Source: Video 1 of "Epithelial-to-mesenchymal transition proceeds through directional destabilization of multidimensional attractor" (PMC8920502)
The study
The authors film human lung cancer cells (A549/Vim-RFP, vimentin labelled with RFP at the endogenous gene) treated with TGF-β, a protein used to induce EMT. They segment and track single cells, and describe each by its outline and by the texture of its vimentin signal.

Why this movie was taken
It shows the images behind one single-cell trajectory, from the 4 ng/ml TGF-β experiment. Each frame is one segmented cell cropped from the vimentin fluorescence image; the uniform dark purple area is outside the cell mask. Vimentin is an intermediate filament protein used as a mesenchymal marker. The colours appear to be a false-colour intensity scale (probably yellow brightest), but no key is given. Widefield microscope, 20× objective; fluorescence was recorded every 10 min for 2 days. The file seems to repeat each image about three times (851 frames, about 285 distinct). No clock or scale bar is printed.

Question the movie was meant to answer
What happens, if anything, to the shape of one cell and to the distribution of its vimentin during TGF-β treatment?

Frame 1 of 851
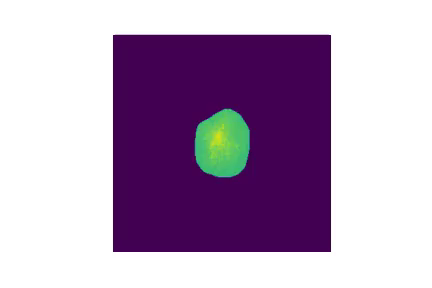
This A549 lung cancer cell begins in a compact, epithelial-like state, with an outline only slightly longer than wide and no drawn-out tail or protrusion. Epithelial cells of this kind normally keep such a form through cell-cell adhesions and cortical actin, though neighbours are masked out here, so contacts cannot be judged.

TGF-β binds its receptor kinases at the cell surface. In other work, these activate Smad2/3, which enter the nucleus with Smad4 and help induce factors such as SNAIL and ZEB1. Those repress E-cadherin and favour mesenchymal genes, including vimentin, while actin and adhesions are rebuilt for spreading and migration. Because RFP is fused to vimentin at its own gene, the signal reports both how much vimentin the cell holds and where its filaments lie.

The cell already contains vimentin, as A549 cells often do. The signal is strongest in an irregular, slightly off-centre patch and falls toward the periphery, so the network is probably gathered beside the nucleus, near the microtubule-organizing centre. Greater cell thickness there could add to this in widefield, and no nuclear marker settles it. The experiment asks whether TGF-β makes this one cell elongate or spread, and whether its vimentin redistributes along with the shape.

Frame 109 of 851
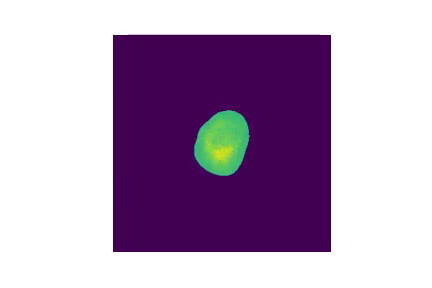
Over roughly the first 6 hours (about 36 distinct images at 10 min), the cell rearranges its vimentin without leaving its compact form. The strongest vimentin signal has moved from one side of the cell centre to the other. Most of this shift happens within the first hour, and the signal then stays on that side, often as a crescent cupping a dimmer, rounded region. That region is probably the nucleus, which vimentin filaments surround but do not enter, so the pattern supports the juxtanuclear reading.

Such a quick shift fits transport of existing filaments along microtubules by dynein and kinesin, or a displacement of the nucleus and its cage, better than new synthesis. The brightest point sits near the top of the scale in every image, so intensity is probably rescaled image by image and vimentin amount cannot be judged. The outline flexes without elongating or spreading. In A549 cells Smad2 is phosphorylated within minutes of TGF-β, while elongation was scored at 48 hours (PMC1177991), so a lag is expected if treatment began near the first image. Without an untreated cell, the shift cannot be credited to TGF-β.

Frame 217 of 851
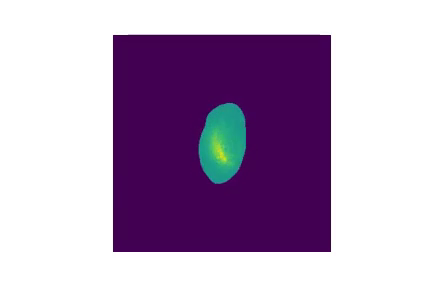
Between about 6 and 12 hours, the cell begins to polarise, changing from a slightly oval form to one nearly twice as long as wide. It narrows at around 8 hours and lengthens by 9, with some later wavering. Its projected area changes little, so it elongates more than it spreads. Pointed corners at its ends come and go, perhaps brief protrusions or segmentation errors.

The vimentin network reorganises alongside. The broad crescent cupping the probable nucleus tightens into a narrow band roughly along the new long axis, standing out more strongly from the rest of the cell. Filaments are probably bundling or being drawn in along microtubules, while actomyosin and adhesions reshape the cell; thinning of the surrounding cytoplasm could add contrast. The timing fits an early TGF-β response, but one cell cannot prove it.

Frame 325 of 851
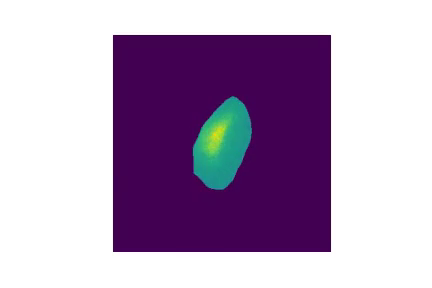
Between about 12 and 18 hours, the cell begins to spread as well as lengthen. Its footprint changes little until 14 hours, then grows, mostly between 14 and 17 hours, and ends roughly a quarter to a third larger. It stays nearly twice as long as wide, with blunt ends and no lasting tail, so this is enlargement of an already polarised cell. New adhesions and actin-driven extension probably flatten it, though growth over these hours could contribute.

The cell first gathers its vimentin into a compact spot by 14 hours, then extends it into a broader streak along the long axis as the body enlarges. The earlier tightening was therefore not one-way. Vimentin probably follows microtubules as they realign with cell polarity, but it remains central and off to one side, without visibly filling the ends. Per-image scaling could alter the streak's apparent width, less so its direction. The timing suits a TGF-β response but does not establish EMT.

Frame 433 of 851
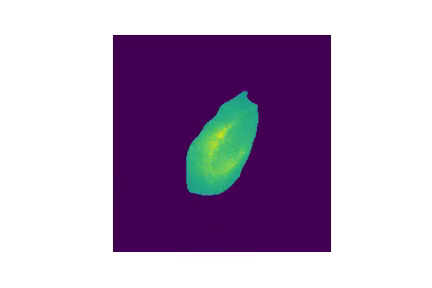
Between about 18 and 24 hours, the cell redistributes vimentin from a one-sided streak into a partial cage around a dimmer oval, probably the nucleus. The streak dominates until 22 hours, with only a faint second arm at 21. By 23 hours a clear second band lines the oval's opposite side, and by 24 the two join at one end in a U. Vimentin also becomes less concentrated: the rest of the cell is brighter relative to the peak, a comparison less affected by per-image scaling.

Filaments have probably spread along microtubules around the nucleus, perhaps joined by newly made vimentin. Nuclear rotation, cell flattening or a focus shift could also expose a cage that was already there.

The cell is not steadily elongated: it rounds to about 1.3 times as long as wide at 20.5 hours, then returns to about twice. Its footprint ends roughly a fifth larger after swings that can exceed a half between images, too abrupt to be read as growth. Bulges on one flank at 19 and 20.5 hours and a thin tail at 21 to 22 do not last, so they may be brief protrusions or mask errors. Vimentin therefore changes more than shape here, without proving EMT.

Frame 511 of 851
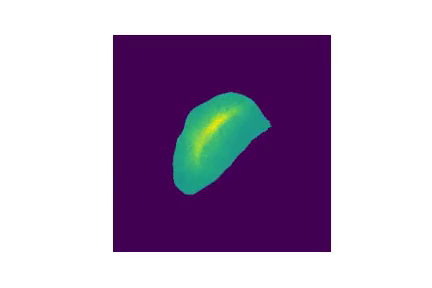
Between about 24 and 28 hours, the cell pulls in and then spreads again, and its vimentin cage gives way to a single curved band. The footprint falls by roughly a third, unevenly, to its smallest near 27 hours, then recovers to about 1.8 times that minimum over the next 90 minutes. Both vimentin arms remain around the probable nucleus during the shrinkage while the rim outside them narrows, so the thin peripheral cytoplasm probably retracted through actomyosin contraction and loss of adhesions, then re-extended by actin assembly. One image about 40 minutes into the recovery nearly doubles the minimum and then drops back, probably a mask or tracking error on top of a slower spread.

The second arm fades as the footprint grows. By the end, one sharp arc follows the bulging side, while the opposite side is nearly straight and ends in a point. This could be a new front-rear asymmetry, but the crop hides migration and neighbours. Filaments may have gathered on one side, or nuclear rotation or focus may hide the other arm. The U-shaped cage was therefore transient, not a lasting step toward EMT.

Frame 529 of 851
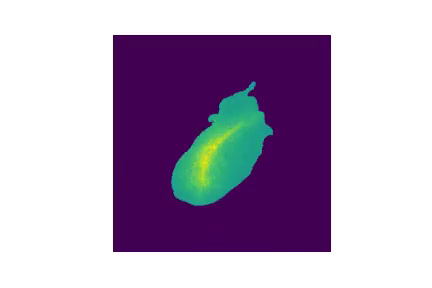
Over about an hour, the cell spreads while its single vimentin arc shifts its densest part. The footprint grows by about a quarter in the first 40 to 50 minutes, mainly along the bulging side and beyond the tapering arm, which suits renewed adhesion and actin-driven extension. Over the same time the densest vimentin moves gradually along the arc, from near mid-cell toward the broad, rounded end. The growth beyond the arm exaggerates this, but the peak also moves relative to the arc itself. The arm stays but narrows and tapers, and the second cage arm does not return. Existing filaments are probably sliding or bundling along microtubules beside the nucleus; a small nuclear rotation or tilt could look similar. An hour is short for new synthesis to explain such a local shift.

The pointed corner comes and goes and the straight side ends gently convex, which weakens my earlier suggestion of a front-rear asymmetry. In the last 10 minutes the outline loses some of the gain and a ragged, vimentin-poor lobe with thin extensions appears at the tapering-arm end. Actin-driven protrusion can advance ahead of vimentin, but so abrupt and jagged an outline may equally be a mask error or part of a neighbour. Whether it persists will help decide.

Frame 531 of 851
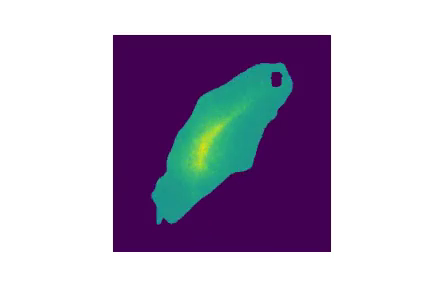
The cell appears to stretch at both ends within one imaging step, about 10 minutes, becoming roughly half again as long and more spindle-shaped. Its mid-body is also about a fifth wider, and the footprint is some 60% larger. The added ends hold little vimentin, while the dense arc beside the probable nucleus keeps its place and curve, its tapering arm only fainter. If the stretch is real, actin-driven protrusion is outrunning the vimentin network; in fibroblasts, vimentin filaments break down into short pieces at new lamellipodia (PMC6755999), so vimentin-poor edges are plausible.

The speed and the all-round gain make me cautious. An outline growing on every side of a nearly unchanged core could equally mean that the mask now includes thin cytoplasm it missed before, or part of a neighbour; the sharp-edged hole near one tip is probably a mask gap rather than a vacuole. The ragged lobe has given way to a smoother, longer end, so its jagged outline was probably a mask error, even if cytoplasm lay there. The elongated form would suit EMT only if it lasts.

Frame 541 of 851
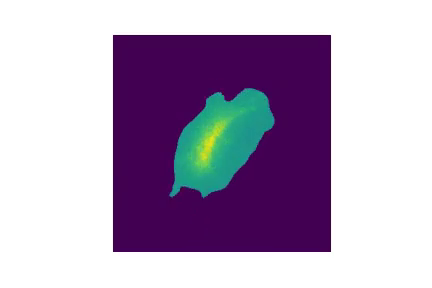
The cell loses the extra length it had just gained, shortening by roughly 30% in about half an hour while its mid-body narrows only slightly. The spindle form therefore did not last, and by the test I set earlier it does not count as a step toward EMT.

The two ends behave differently after a shared start. Both draw in during the first 10 minutes, and the tapering-arm end then changes much less. The end nearer the dense vimentin is drawn long again 10 minutes later, then short once more. If real, thin cytoplasm is probably retracting as actomyosin pulls and adhesions release, with a brief re-extension at one end. The concave edge between a thin tail and a small point would then be membrane still pinned at remaining adhesions. The lost ends held little vimentin, one end reversed within minutes and the outline is newly notched, so a mask gaining and losing dim cytoplasm remains a strong alternative.

The dense arc beside the probable nucleus keeps its length and direction throughout; only its faint arm bends slightly. The vimentin core is thus steadier than the outline.

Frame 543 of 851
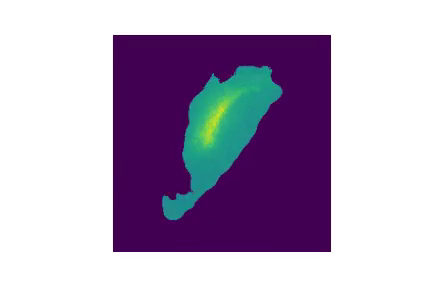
The cell appears to put out a long tail in one imaging step, about 10 minutes, from the end nearer the dense vimentin, becoming roughly 30% longer. The growth is one-sided: measured from the vimentin arc, the opposite end barely advances and only changes its corners, while the mid-body keeps its width. If real, the tail could be a fast actin-driven protrusion whose widened tip has spread beyond a narrow neck.

I doubt that it is entirely new, because this same end was drawn as shortening, lengthening and shortening during the previous half hour. Dim cytoplasm that stays in place while the mask drops and regains it would explain these changes, which weakens the retraction-with-pinned-membrane reading. The scalloped tip could also belong to a neighbour.

The vimentin arc keeps its length, curve and faint arm, and the tail holds only weak, even signal no stronger than the cell's dim rim, so the filament core is not visibly following the outline. Only a tail that lasts would support mesenchymal elongation.

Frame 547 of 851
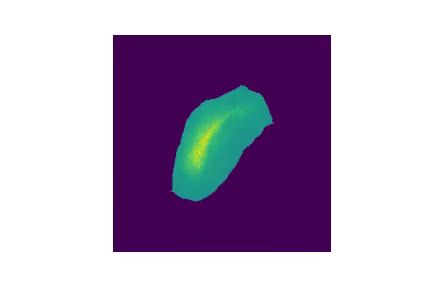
The cell loses its tail within about 10 to 20 minutes, becoming roughly 30% shorter and returning to a blunt, moderately elongated form. By the test I set, the tail does not count as mesenchymal elongation. Measured from the vimentin arc, nearly all the loss is at the end next to the dense vimentin, which is now broad and rounded; the opposite end keeps its reach and only loses its notch.

If real, adhesions at the tail tip let go and actomyosin pulled the cytoplasm back, which can happen in minutes in other cells and might broaden this end. But the same end has now been drawn as growing or shrinking several times within an hour, so a mask that gains and drops dim cytoplasm, or part of a neighbour, is more likely.

The vimentin arc keeps its length and curve, and its faint arm persists. The filament network is therefore a steadier guide to this cell's organisation than its outline, and shows no new step toward EMT.

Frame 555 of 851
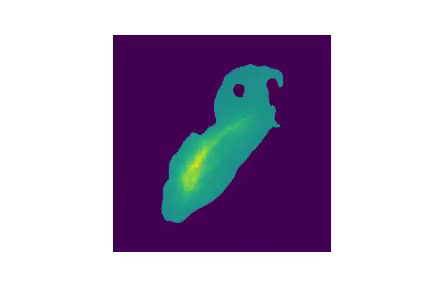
The cell keeps its vimentin core while the outline changes abruptly again, this time at the end the faint arm points toward. Over about 20 minutes the outline lengthens slightly and fills out on the arc's outer side. In the last 10 minutes that flank is cut back and a large, vimentin-poor lobe appears beyond the arm, making the cell about 40% longer than at the start. If real, the lobe is a thin, actin-driven protrusion running ahead of the filaments. Its round hole and hooked edge suggest instead a mask tracing dim cytoplasm or part of a neighbour. A lobe was drawn here an hour or so ago, so something thin may lie there throughout.

The arm itself becomes more distinct and slightly straighter, lining up with the long axis, while the densest part stays near the other end. Filaments may be bundling or sliding along microtubules, though per-image scaling could sharpen the arm. The arm does not enter the lobe, so there is still no clear step toward EMT.

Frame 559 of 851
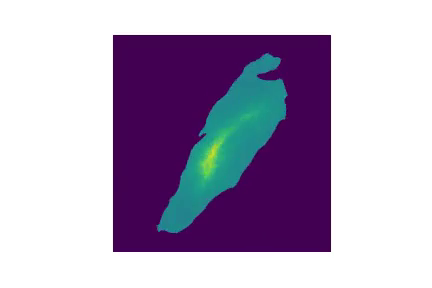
The cell keeps much of the lobe beyond the faint vimentin arm and reaches out at its other end, becoming about an eighth longer and more spindle-shaped within about 10 minutes. Measured from the vimentin arc, the gain is all at the end next to the dense vimentin, which narrows into a blunt tail; the arm end draws back slightly, the lobe's outer edge being trimmed. The lobe's hole and hook are gone and its flank now runs almost smoothly into the body, so the hole was probably a mask gap and the lobe looks more like real, thin cytoplasm than I judged before. A deep new cleft at its tip keeps a neighbour or mask error possible.

If real, actin-driven protrusion is extending one end of the cell along its existing axis while the other thins or retracts a little. The vimentin core does not follow: the arc keeps its course, while its arm grows fainter and patchier and still stops short of the lobe tip. The outline resembles the brief spindle of about an hour and a half ago, so it needs to last before it supports EMT.

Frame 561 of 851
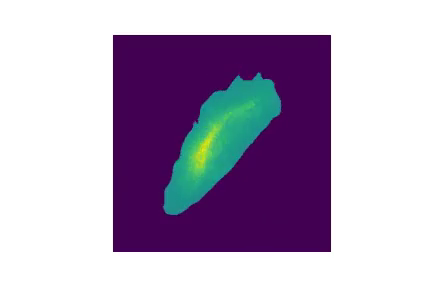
The cell does not keep its longer spindle: within one imaging step, about 10 minutes, it becomes nearly a fifth shorter. Measured from the vimentin arc, both ends draw in by similar lengths. The arm end gives up more footprint, because the cleft and the tip beyond it are gone; the opposite tail shortens but stays narrow. The lobe's broad base survives, so part of it is probably real cytoplasm, while its tip was either a thin protrusion that retracted through actomyosin pull and adhesion release, or a mask error. The jagged new edge favours the mask.

The vimentin core again holds its length and curve. Its arm looks brighter and more continuous, and the rest of the cell is brighter relative to the peak. Ten minutes is short for new synthesis, so filament bundling, a small focus change or image rescaling is likelier. The arm now lies nearer the cell end only because the outline shortened, not because filaments advanced. The cell remains more than twice as long as wide, an elongation steadier than its tips.

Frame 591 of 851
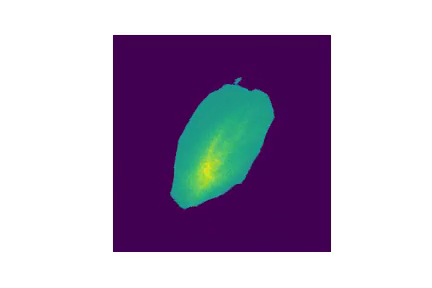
Over about 100 minutes, the cell relaxes from a narrow spindle into a shorter, broader oval. It loses roughly a fifth of its length and widens by about a quarter, with little net change in footprint. The narrow tail next to the dense vimentin is still long half an hour in, then shortens unevenly and ends blunt. Release of tail adhesions and actomyosin pull, with spreading at the flanks, could do this; mask errors may add to the wavering.

This time the vimentin core changes too. The long arm stays distinct for the first half hour, then blurs within about 20 minutes and never regains its sharp line. The dense band later shortens into a diffuse patch closer to the blunt end. Filaments have probably unbundled or been drawn back along microtubules, perhaps toward the microtubule-organizing centre, though nuclear rotation or defocus could also blur the arm. My earlier view that the core and elongation were steady holds only for the previous hours: both are reversible, without clear progress toward EMT.

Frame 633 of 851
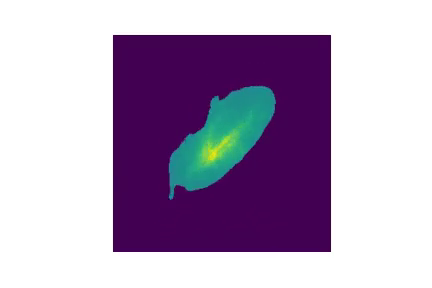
The cell rebuilds a long vimentin arm over about 140 minutes, this time along the opposite flank from the one that blurred. The dense patch near the blunt end first tightens, then within 50 minutes a faint second arm leaves it, making a V around a dimmer region, probably part of the nucleus. This arm strengthens while the old one fades. In the last 20 minutes, patch and arm merge into one streak along the long axis, nearer mid-cell. Filaments are probably bundling along realigned microtubules; nuclear rotation or tilt could also swap the visible arm.

The body wavers, then loses roughly a quarter of its footprint, mostly in one 20-minute step late on. It narrows rather than shortens, giving up cytoplasm on the flank away from the new arm, so actomyosin retraction is plausible. The stubs and notches there suggest some mask loss. The thin tail is new and untested. The loss of the sharp arm was thus not lasting, but cyclic remodelling is still not clear EMT.

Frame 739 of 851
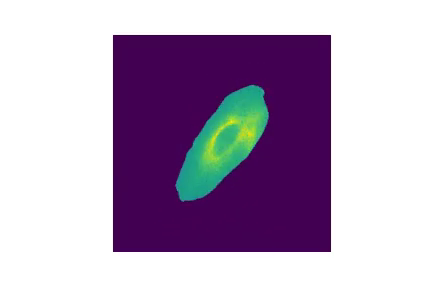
The cell turns its one-sided vimentin streak into a closed ring around a dimmer oval, probably the nucleus, over about six hours. The streak first lengthens along one flank for two hours. A second arm then brightens to form a V, which rounds into a cage within the next hour. The ring is uneven at first, strongest at one pole, and is the most complete of the movie by the end. A separate dense patch beside it lies where the far part of the arm ran, so it is probably a remnant. Filaments probably spread around the nucleus along microtubules; nuclear movement or a focus change could also reveal an existing cage.

The cell shrinks about three hours in and re-expands within an hour, then narrows again, keeping its elongated form. The thin tail was gone within an hour, so it was not lasting. Vimentin is also more widespread relative to its peak, which could include new protein, but its amount is unknown. A perinuclear cage alone does not show EMT.

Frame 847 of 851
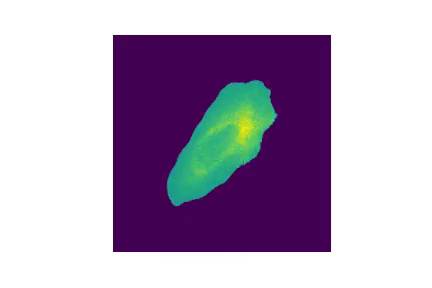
The cell keeps its perinuclear vimentin cage for about six hours, but the cage opens out and its densest filaments settle beside one pole. The dim oval it encloses, probably the nucleus, becomes about a quarter longer and slightly wider, measured across the ring, mostly about two hours in, while the ring grows fainter and less even. The nucleus may be flattening or growing, or filaments that partly covered it may have moved to its edges; a focus change could look similar. The adjacent patch becomes the steady peak, so it is not just a leftover of the earlier arm: filaments probably gather there near the microtubule-organizing centre.

The cell shortens and broadens within the first hour or so, then wavers without net growth until about five hours in. A vimentin-poor, angular lobe beyond the patch appears in one image after four hours and is gone in the next, so it may be a mask error. The cell re-extends mainly in the last hour and ends with a footprint roughly a third larger, consistent with renewed actin-driven spreading. Its angular end beyond the patch is recent and untested. The cell finishes larger and more elongated than it began, with repeatedly remodelled vimentin. That is compatible with a TGF-β response, but the path was reversible and does not prove completed EMT.

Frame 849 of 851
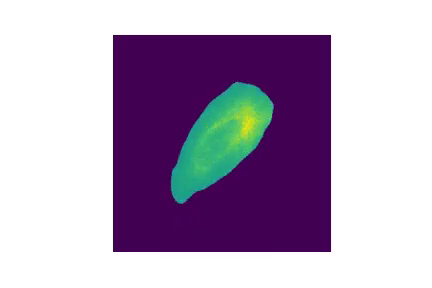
The cell loses the angular corners beyond its dense vimentin patch within one imaging step, about 10 minutes, and becomes a smoother oval with a footprint about a tenth smaller. Most of the loss is at that end and on the flank beside the patch; the opposite end keeps its reach but is trimmed into a narrower, blunt tip. If real, thin edges retracted as adhesions released and actomyosin pulled. The lost corners were ragged and held little vimentin, so a corrected mask is at least as likely, and part of the late size gain I reported belonged to that outline.

The vimentin core barely changes. The patch keeps its place at one pole of the probable nucleus, lying nearer the edge only because the edge moved in. The cage persists, fainter at its far pole, which may be rescaling or focus. The cell thus remains elongated with a juxtanuclear vimentin focus, compatible with a TGF-β response but not proof of EMT.

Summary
In other work, TGF-β acts through Smad2/3 and EMT factors to weaken epithelial adhesion and remodel actin and vimentin; A549 cells lose contacts and elongate by 48 hours (PMC1177991). Here an A549 cell starts compact, with vimentin in a slightly off-centre patch, probably beside the nucleus. Vimentin shifts sides within the first hour, without elongation over the first 6. By 12 hours the cell is nearly twice as long as wide, and at about 14–17 hours its footprint grows. Vimentin forms a streak, a partial cage by 24 hours and a single arc by 28. The largest spreading follows: the footprint rises from 27 hours to about three times its starting size at 31–33, then falls by roughly a quarter within an hour at 34–35. Between about 29 and 32 hours the outline also gains and loses vimentin-poor ends, often within 10 minutes, many probably mask errors, while the arc stays steady. The cell relaxes into a broader oval by 33 hours and vimentin gathers toward one end. A new streak forms by 35 hours, a closed cage by 41 and an opened cage with a dense focus at one pole by 47. Microtubule transport, actomyosin and adhesions probably drive this, but none is labelled.

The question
The cell changes from slightly oval to more than twice as long as wide, and ends with roughly double its starting footprint if the crops share one scale (frames 1 and 849), below its peak near 33 hours. Its vimentin goes from a compact patch to an arc (511, 543), a diffuse patch near one end (591) and a perinuclear cage with a dense focus (739, 849). The movie answers the question partly. The change in shape and texture is clear, but the path is uneven and reversible. It cannot show that TGF-β caused it, that vimentin amount rose or that EMT was completed: there is no untreated cell, intensity key, nuclear marker or view of neighbours, and intensity is probably rescaled in each image.

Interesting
First, vimentin alternates between one-sided streaks and two-armed cages (24, 28, 35 and 41 hours). The network may switch repeatedly between bundled and nucleus-wrapping states. I am confident of the pattern, less of the cause, since nuclear rotation or focus could mimic it. Confocal stacks with nuclear and microtubule labels, with and without nocodazole, would test this.

Second, the densest vimentin lies near one cell end at 33 hours and near the other at 47, while the long axis keeps a similar direction. This could mark a polarity reversal. I am moderately sure of the switch but unsure of its meaning. Centrosome and Golgi markers, with uncropped tracks, would show whether migration reverses too.

Third, the outline changes around a stable vimentin arc at 30–32 hours. Actin may protrude without vimentin, but I have low confidence: the added ends are no brighter than the cell's dim rim, so mask errors are likely. A membrane label and LifeAct, imaged every minute, would decide.

